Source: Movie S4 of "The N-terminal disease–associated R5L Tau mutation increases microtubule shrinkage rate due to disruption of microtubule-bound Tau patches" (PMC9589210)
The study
The authors use a cell-free system of purified bovine brain tubulin and purified Tau to ask how R5L, a mutation in Tau's N-terminal projection domain associated with progressive supranuclear palsy, affects Tau's interactions with tubulin and microtubules.

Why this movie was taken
It is the R5L-Tau half of a pair; Movie S3 shows WT-Tau. Microtubules are grown at 37 °C from GMPCPP-stabilised seeds attached to glass, with 5 µM tubulin and GTP, and viewed by TIRF microscopy. The chamber holds 750 nM unlabelled R5L-Tau plus 300 pM Alexa 647-labelled R5L-Tau, so that individual molecules can be seen. Seeds and free tubulin carry Alexa 488. The legend gives no colour key; green is presumably tubulin and magenta labelled Tau. Single panel. Tau was imaged at 10 frames/s and microtubules at 2 frames/s; no clock is printed. Scale bar 2 µm.

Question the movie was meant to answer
How do individual R5L-Tau molecules behave on a dynamic microtubule, whether they stay in place or move along it, and for how long?

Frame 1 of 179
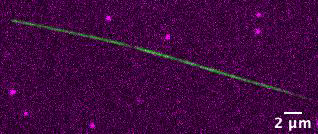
The system is a single microtubule built from purified brain tubulin in a chamber containing R5L-Tau. GTP-tubulin adds to the ends of a glass-anchored, GMPCPP-stabilised seed; hydrolysis then leaves a GDP lattice that can shrink if its GTP-rich cap is lost. Tau is a largely disordered protein that grips the lattice through its microtubule-binding repeats and proline-rich region, while the N-terminal projection domain, where R5L lies, extends outward. In other single-molecule work, Tau on microtubules either stays in place or diffuses along the lattice without ATP, and may also form cooperative patches. With about one labelled molecule per 2,500, each tracer should report how one R5L-Tau behaves among many unseen neighbours, which probably occupy much of this lattice.

At the start, the microtubule is already polymerised, roughly 34 µm long and nearly straight. Its tubulin signal is uneven and fades toward one end, perhaps through sparse labelling, a tapered tip or an end lifting out of the evanescent field; seed and polarity cannot be told apart. No labelled Tau is clearly bound to it. The bright Tau spots lie off the lattice, probably stuck to glass, and offer an immobile reference. One frame cannot show growth, diffusion or dwell time.

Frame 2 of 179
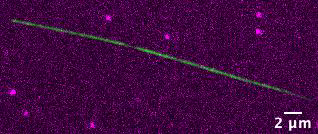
The microtubule did not visibly change, and no labelled R5L-Tau clearly landed on it. If consecutive frames follow the Tau acquisition rate, only about 0.1 s has passed. Growth at the usual in vitro rate of around a micrometre per minute would add only a few nanometres, and even typical shrinkage would move an end by only tens of nanometres, so unchanged ends do not show that the polymer has stopped exchanging tubulin.

Tau is different: in other single-molecule studies, a diffusing molecule covers roughly 0.1–0.3 µm in this time, which could be detectable here. The empty-looking lattice therefore probably reflects how rarely a tracer binds at 300 pM, while unlabelled R5L-Tau may still occupy it unseen. The Tau spots away from the microtubule all persist in place, supporting the earlier reading that they are stuck to glass; freely diffusing Tau would be gone within a frame.

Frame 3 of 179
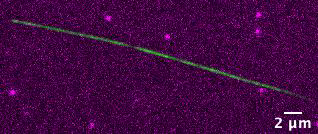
A labelled R5L-Tau molecule has probably just arrived from solution: a spot absent in the previous frame now sits beside the microtubule, toward its fading end. Free Tau diffuses too fast to form a sharp spot, so something held this molecule for much of the exposure. Whether that was the lattice is uncertain, because its centre lies about half a micrometre off the tubulin line. That is more than a disordered Tau chain, tens of nanometres across, could span, so it either landed on nearby glass or is lattice-bound but displaced by imperfect channel alignment. Movement along the microtubule's axis would favour lattice binding; one frame cannot show this or give a dwell time.

Elsewhere, one off-lattice Tau spot has nearly vanished, through detachment, blinking or bleaching, so not every spot called stuck earlier is a lasting reference. The microtubule itself shows no visible growth or shrinkage.

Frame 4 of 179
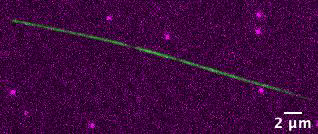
The newly arrived R5L-Tau molecule has stayed put. It is still beside the microtubule toward the fading end, shifted by less than about 0.1 µm, no more than the apparent jitter of Tau spots well away from the lattice. Something has therefore held it across two frames, about 0.1 s if these follow the Tau acquisition rate, ruling out a fleeting pass through the evanescent field. It shows no clear diffusion along the microtubule axis, but one interval cannot exclude it, since a random walker often ends a step near its start. Because it also remains about half a micrometre off the lattice, adsorption to glass explains it at least as well as static lattice binding.

The off-lattice Tau spot that nearly vanished is visible again in the same place, so blinking or noise now looks likelier than the detachment or bleaching suggested earlier. Dim frames therefore need not end a dwell. The microtubule shows no visible growth or shrinkage.

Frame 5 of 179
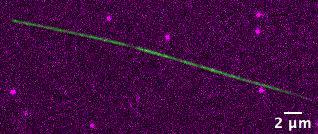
The R5L-Tau molecule beside the microtubule is still held in place. It has now been in three consecutive frames, about 0.2 s at the Tau acquisition rate, and has moved less than 0.1 µm in each interval, no more than the Tau spots far from the lattice. A Tau molecule diffusing at the rates reported in other work would probably have wandered a few tenths of a micrometre along the lattice by now, so free one-dimensional diffusion looks less likely, though two short steps cannot exclude slow diffusion. Its offset of about half a micrometre from the tubulin also persists, so this immobility may reflect adsorption to glass rather than a static grip on the lattice.

No tracer has clearly landed on the microtubule itself. The faint end can be traced slightly farther, but a change this small at such low signal is better explained by noise or tip wobble in the evanescent field than by growth, which would add only nanometres.

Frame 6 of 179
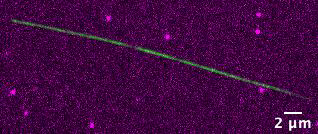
The system did not visibly change. The R5L-Tau molecule beside the microtubule is now in its fourth consecutive frame, about 0.3 s if these follow the Tau acquisition rate, and still moves no more than the Tau spots far from the lattice. At the diffusion rates reported in other work, a mobile Tau would typically be about 0.2–0.5 µm from its landing point by now, so a third short step further weakens free diffusion along the lattice. What holds it is still unresolved: it remains about half a micrometre off the tubulin, so adsorption to glass explains its immobility as well as a static hold on the lattice would. The dwell is still open-ended, giving only a minimum.

No tracer has clearly landed on the microtubule itself. The faint end, traceable slightly farther in the last frame, has drawn back again; this reversal supports noise or tip wobble rather than tubulin addition followed by loss.

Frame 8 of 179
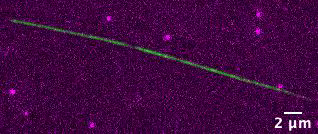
The first R5L-Tau event near this microtubule has ended, and a second has begun. The molecule beside the lattice stays at its site for one more frame, then disappears. It was therefore visible for five frames, about 0.5 s at the Tau acquisition rate, before it detached, bleached or blinked. In the frame where it is lost, a bright Tau spot sits about 2 µm nearer the fading end. A faint Tau signal was already on the tubulin there one frame earlier, while the first molecule was still bright, so these are two molecules rather than one that slid.

The bright spot lies roughly 0.4 µm off the lattice, on the opposite side from the first. A constant channel misalignment cannot explain both offsets, so at least one molecule was probably on glass. Whether the faint signal on the tubulin was the same molecule, touching the lattice before settling beside it, cannot be told. Another tracer, far from the lattice, brightens for a single frame, so short contacts alone do not identify microtubule binding. The microtubule shows no clear length change.

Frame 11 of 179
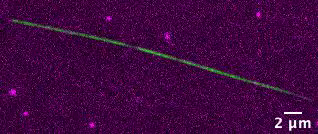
An R5L-Tau molecule has now probably bound the microtubule itself, briefly. In the first frame of this interval a bright Tau spot appears centred on the tubulin, a few micrometres from the fading end. It is drawn out along the lattice to about one and a half times its width across it, as expected if the molecule diffused along the polymer during the exposure, although two tracers side by side would look similar. In the next frame a spot of about half that brightness remains, about 0.3 µm nearer the fading end, and nothing clear after that. The visit thus lasted about 0.2 s, fitting weak, rapidly exchanging binding, though bleaching could also end it.

The spot noted at frame 8 is gone, over 3 µm from this landing, too far for one diffusive step. Because the new spot sits on the tubulin, channel alignment is probably good, so both earlier beside-lattice molecules were likely on glass.

Off the lattice, one long-lived Tau spot vanishes abruptly by bleaching, blinking or detachment. Microtubule length shows no clear change.

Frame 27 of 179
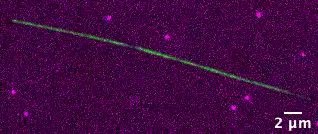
Several labelled R5L-Tau molecules land on the microtubule within about 0.4 s and leave at once. In frames 15-16 one sits on the tubulin beside the persistently dim mid-length stretch and another about 11 µm away, toward the fading end. In frame 17 the mid-length spot is gone, while a new one lies 2.2 µm farther from the fading end, too far for one diffusive step and so probably a separate landing. The other spot has shifted about 0.6 µm toward the fading end, a large but possible diffusive step, or a second landing. Frame 18 shows one more brief landing, between mid-length and the fading end, and by frame 19 the lattice is clear. Each visit thus lasted about 0.1-0.3 s at the Tau acquisition rate, fitting weak, rapidly exchanging binding at scattered sites. A weak spot in frame 22, where the second molecule sat at frame 16, could be rebinding.

Tracers also land well off the lattice, and one about 1.7 µm away stays put from frame 24 to 27, so glass adsorption continues. A long-lived glass spot has meanwhile vanished. The microtubule shows no clear length change.

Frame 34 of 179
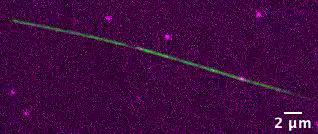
A labelled R5L-Tau molecule has bound the microtubule and probably diffused along it. Clear by frame 32, it stays on the tubulin through frame 34 and shifts about 0.4 µm toward mid-length, whereas glass-bound Tau spots jitter by less than 0.1 µm. It looks drawn out in the first two frames and compact in the last, as expected if it moved during some exposures. Two same-way steps do not imply directed transport: Tau is no motor, and a random walk does this half the time. The dwell, at least 0.2 s at the Tau acquisition rate, is still open.

A separate tracer appears near the fading end only in frame 29, about 4.5 µm from this one, too far to be the same molecule. A fainter signal in frames 33-34, near the mid-length site used around frame 16, is too weak to count as a landing.

Three off-lattice tracers vanish, so bleaching could also shorten apparent dwells. Microtubule length shows no clear change.

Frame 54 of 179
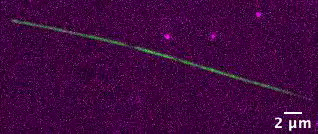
The R5L-Tau molecule tracked at frame 34 moves back about 0.25 µm toward the fading end by frame 36, pauses, and is gone at frame 38. This reversal supports diffusion over directed transport, because the step is several times the jitter of glass-bound spots. Its dwell was six frames, about 0.6 s at the Tau acquisition rate.

A second R5L-Tau lands about 8 µm from the opposite end at frame 35 and leaves after four or five frames. It steps about 0.2 µm one way, on by a little more, then 0.2 µm back, so it too probably diffuses. A third appears only in frame 38, about 11.5 µm from the fading end and drawn out along the lattice. No clear landing follows up to frame 54.

Three glass-bound tracers are lost during this interval after lasting 4.5 s or more, and two more persist. They are about as bright as the lattice-bound molecules, so each probably carries one dye, and bleaching must usually take seconds. Visits of half a second on the lattice therefore mostly end by unbinding. Microtubule length shows no clear change.

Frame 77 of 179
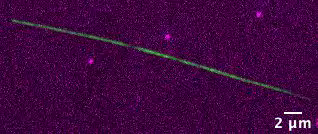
R5L-Tau lands on the microtubule repeatedly in this interval, and one molecule can be followed as it diffuses. It appears at frame 69 about 10 µm from the end opposite the fading one, moves 0.8 µm toward that end over two frames, comes back 0.4 µm, and is gone at frame 73. In frame 70 it is drawn out to about twice its usual length along the lattice. These steps are several times the jitter of glass-bound Tau, and the reversal fits a random walk without directed transport. The dwell is about 0.4 s at the Tau acquisition rate.

Earlier, in frames 55-59, a drawn-out faint signal and then a compact spot are followed by two molecules, about 4 and 7.5 µm from that same end. The two shift in opposite directions, which no stage movement could produce. Single-frame landings occur at the fading tip in frame 57, about 9.5 µm from the opposite end in frame 62, and at two sites toward the fading end in frames 66 and 67. The lattice is empty near the frame-62 site until frame 69, so the molecule followed there is a new arrival.

A different tracer stays 0.4-0.5 µm beside the lattice from frame 62 to 70 without drifting along it, probably adsorbed to glass. Microtubule length shows no clear change.

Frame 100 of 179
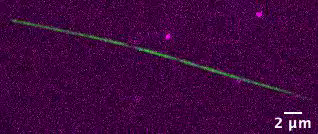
R5L-Tau makes a few very brief contacts with the microtubule early in this interval, then none are seen. A labelled molecule lies on the tubulin in frame 78, between mid-length and the fading end. Another appears in frame 79 about 4 µm nearer mid-length, and a weaker one in frame 80 some 3 µm back. These jumps are too long for one diffusing molecule, so they are probably separate landings of 0.1 s or less at the Tau acquisition rate. A weak spot on the lattice just past the dim mid-length stretch at frame 85 is probably a fourth. From frame 86 to 100 no labelled molecule is detected on it, although unlabelled R5L-Tau may still be exchanging unseen.

One glass-bound tracer is lost at frame 78, while two others persist throughout. A tracer almost 3 µm from the lattice appears only in frames 96-97, so tracers are still reaching the surface.

Both microtubule ends stay put, but this says little about their dynamics: the tubulin signal shows no sign of being renewed at 2 frames/s, so it may be a still picture laid under the Tau recording.

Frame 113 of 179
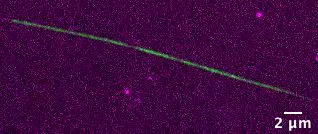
No labelled R5L-Tau clearly binds the microtubule over these roughly 1.3 s, so the lull in visible landings continues. At most, a weak spot lies on the lattice about 10 µm from the fading end in frame 111 alone. Another weak Tau signal, about 8 µm from the fading end at frames 99-102, is centred some 0.4 µm beside the tubulin, so it is probably on glass. Pale signal also recurs beside the dim mid-length stretch, about 0.7 µm off the tubulin, without forming a compact spot.

Tracers are still reaching the surface, so the labelled pool is not exhausted. By frame 111 a tracer sits about 5 µm from the lattice and holds its position through 113, and another holds at the edge of the field, both probably adsorbed to glass. A glass-bound tracer present since the start vanishes after frame 103, after about 10 s, through bleaching or detachment. This far outlasts every lattice visit seen so far, again suggesting that those usually ended by unbinding.

Microtubule length shows no clear change.

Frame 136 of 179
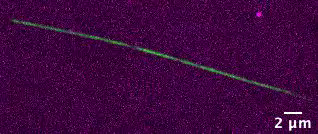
Labelled R5L-Tau binds the microtubule again, ending a lull of more than 4 s in visible landings. At frame 131 a bright Tau spot lies on the tubulin about 10 µm from the fading end. In frame 132 it is gone, and a weaker, slightly drawn-out spot lies 1.4 µm nearer mid-length; frame 133 shows a third, about 7 µm from the fading end. Each is seen in one frame only. The 1.4 µm jump is several times the steps of molecules that could be followed earlier, so three separate landings of about 0.1 s fit better than one moving molecule.

Another tracer appears about 0.7 µm beside the dim mid-length stretch in frames 130-133, where faint signal has recurred before. Its offset and immobility fit adsorption to glass better than lattice binding.

One glass tracer seen at 113 is lost at once, and one that arrived later is gone after about 0.5 s, while another persists throughout. Newly landed tracers can thus detach within a second, whereas several present at the start lasted for seconds. Since bleaching must be at least as slow as the long stays imply, it is unlikely to end most visits to the lattice. Microtubule length shows no clear change over these roughly 2.3 s.

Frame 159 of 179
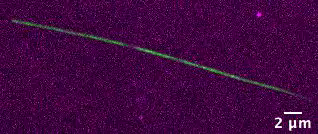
Labelled R5L-Tau now lands on the microtubule repeatedly, at sites scattered along almost its whole length. Frame 140 shows a spot between mid-length and the fading end. A drawn-out spot follows about 3 µm nearer the fading end in frame 141 and moves some 0.4 µm by frame 142, probably by diffusion. Single-frame landings follow past mid-length in frame 145 and closer to the fading end in frame 146. At frames 152-154 one molecule sits about 1 µm from the well-defined end. It shifts 0.2 µm one way and back, more than glass-bound Tau does, and is gone after about 0.3 s at the Tau acquisition rate. In frame 155 yet another lies on the dim mid-length stretch.

The separations between successive sites are mostly micrometres, too far for one molecule to cover between frames, so these are different arrivals. Their clear spot at the dim stretch shows that Tau can reach this part of the lattice, although low tubulin signal also makes Tau easier to see there, so it need not be a preferred site.

Brief tracers also appear microns off the lattice in frames 147-148 and 151, while one glass-bound tracer persists throughout. Microtubule length shows no clear change.

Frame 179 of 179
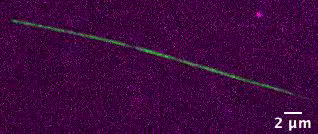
Labelled R5L-Tau keeps landing until the end. In frame 173 a bright spot lies on the tubulin just past the dim mid-length stretch. In frame 175 another sits about 8.5 µm from the well-defined end; each is seen clearly in one frame only, about 0.1 s at the Tau acquisition rate. A tracer also lies at the very tip of the fading end in frames 174-175, as bright in the second frame as Tau elsewhere on the lattice. If it is bound there, the tip is still within reach of the evanescent field. A weak spot near the fading end in frame 164 is a less certain landing.

On glass, about 7 µm from the lattice, a tracer arrives at frame 166 less than 1 µm from the long-lived one. It holds its position through 173 and is gone at 174, a stay of 0.8 s. Its neighbour persists, so the loss reflects that molecule detaching, bleaching or blinking, not a change in focus.

Across the movie, R5L-Tau lands about thirty times along the lattice and usually stays for a single frame. The few molecules that last longer move back and forth, as in diffusion. R5L's effect needs comparison with WT-Tau. Neither end changes position, but the tubulin signal may be a still picture, so polymerisation cannot be judged.

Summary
Purified GTP-tubulin polymerises from GMPCPP seeds, and Tau binds this lattice through its repeats and proline-rich region. Only about one R5L-Tau in 2,500 is labelled, so each spot samples a mostly unseen population.

Times assume 10 frames/s, so the movie spans about 18 s. One microtubule, about 34 µm long throughout, receives roughly thirty short visits from labelled R5L-Tau, scattered along its length. About two-thirds last a single frame, and the longest lasts 0.6 s. Lines drawn parallel to it over bare glass collect only one to six visits each, so most of these contacts are binding to the microtubule. Visits cluster at about 0.7–1.8 s, 3–4 s, 5.5–8.5 s and 13–17.5 s, with a lull of over 4 s after 8.5 s in which only one weak candidate appears.

Tracers also stick to glass, some for a few frames and one throughout. Neither end grows or shrinks. In the paper's Movie S2, with the same unlabelled R5L-Tau, one end grows at about 1.5 µm/min, which would add roughly 0.4 µm here. However, the tubulin signal shows no sign of being renewed during the recording and may be a still picture, so polymerisation dynamics remain untested.

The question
R5L-Tau binds the microtubule transiently, usually for 0.1–0.2 s and for at most 0.6 s here. The molecules that last long enough to follow move along the lattice: from one frame to the next they shift by roughly 0.3 µm, against 0.06 µm or less for glass-bound Tau. Clear examples are frames 32–37 (0.4 µm toward mid-length, then 0.25 µm back), 35–39, and 69–72 (0.8 µm one way, then 0.4 µm back). Such reversals fit one-dimensional diffusion and argue against directed transport. None of the longer visits on the tubulin is clearly static; the immobile spots of frames 3–7 and 62–70 lay about half a micrometre off it and were probably on glass. Single-frame visits cannot be classified, and fast-moving molecules may be missed. Other work describes both diffusive Tau and cooperative Tau envelopes on microtubules [PMC13619133]; isolated tracers like these cannot show envelopes. The paired WT-Tau movie also shows mostly single-frame visits, and its longest immobile spots lie slightly off the tubulin, so one microtubule of each kind cannot establish an effect of R5L.

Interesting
1. A dim mid-length stretch persists throughout, with Tau landing beside it at frames 15–16 and 173 and on it at 155. It could be a seed boundary, a lattice defect or sparse labelling. Visits there are not clearly more frequent than elsewhere, so preferred binding is unsupported. Differently labelled seeds and landing maps from many microtubules would test this.

2. Glass-bound tracers fall from about seven to one, although new ones keep arriving, most of which leave within a second. The original ones lasted from 1 s to the whole movie at similar brightness, so bleaching probably takes several seconds. Most lattice visits, far shorter, therefore probably end by unbinding. I am fairly confident of this, unless the long-lived spots carry several dyes; varying the laser power would test it.

3. One microtubule end stays faint throughout. It could be a tapered or incomplete tip, or an end rising from the evanescent field. Tracers seen at the tip in frames 57 and 175 are about as bright as Tau elsewhere on the lattice, which weakly favours less tubulin or less label over a raised end, if they were bound to it. Interference reflection imaging, varied TIRF depth and an end-binding (EB) protein marker could separate these.

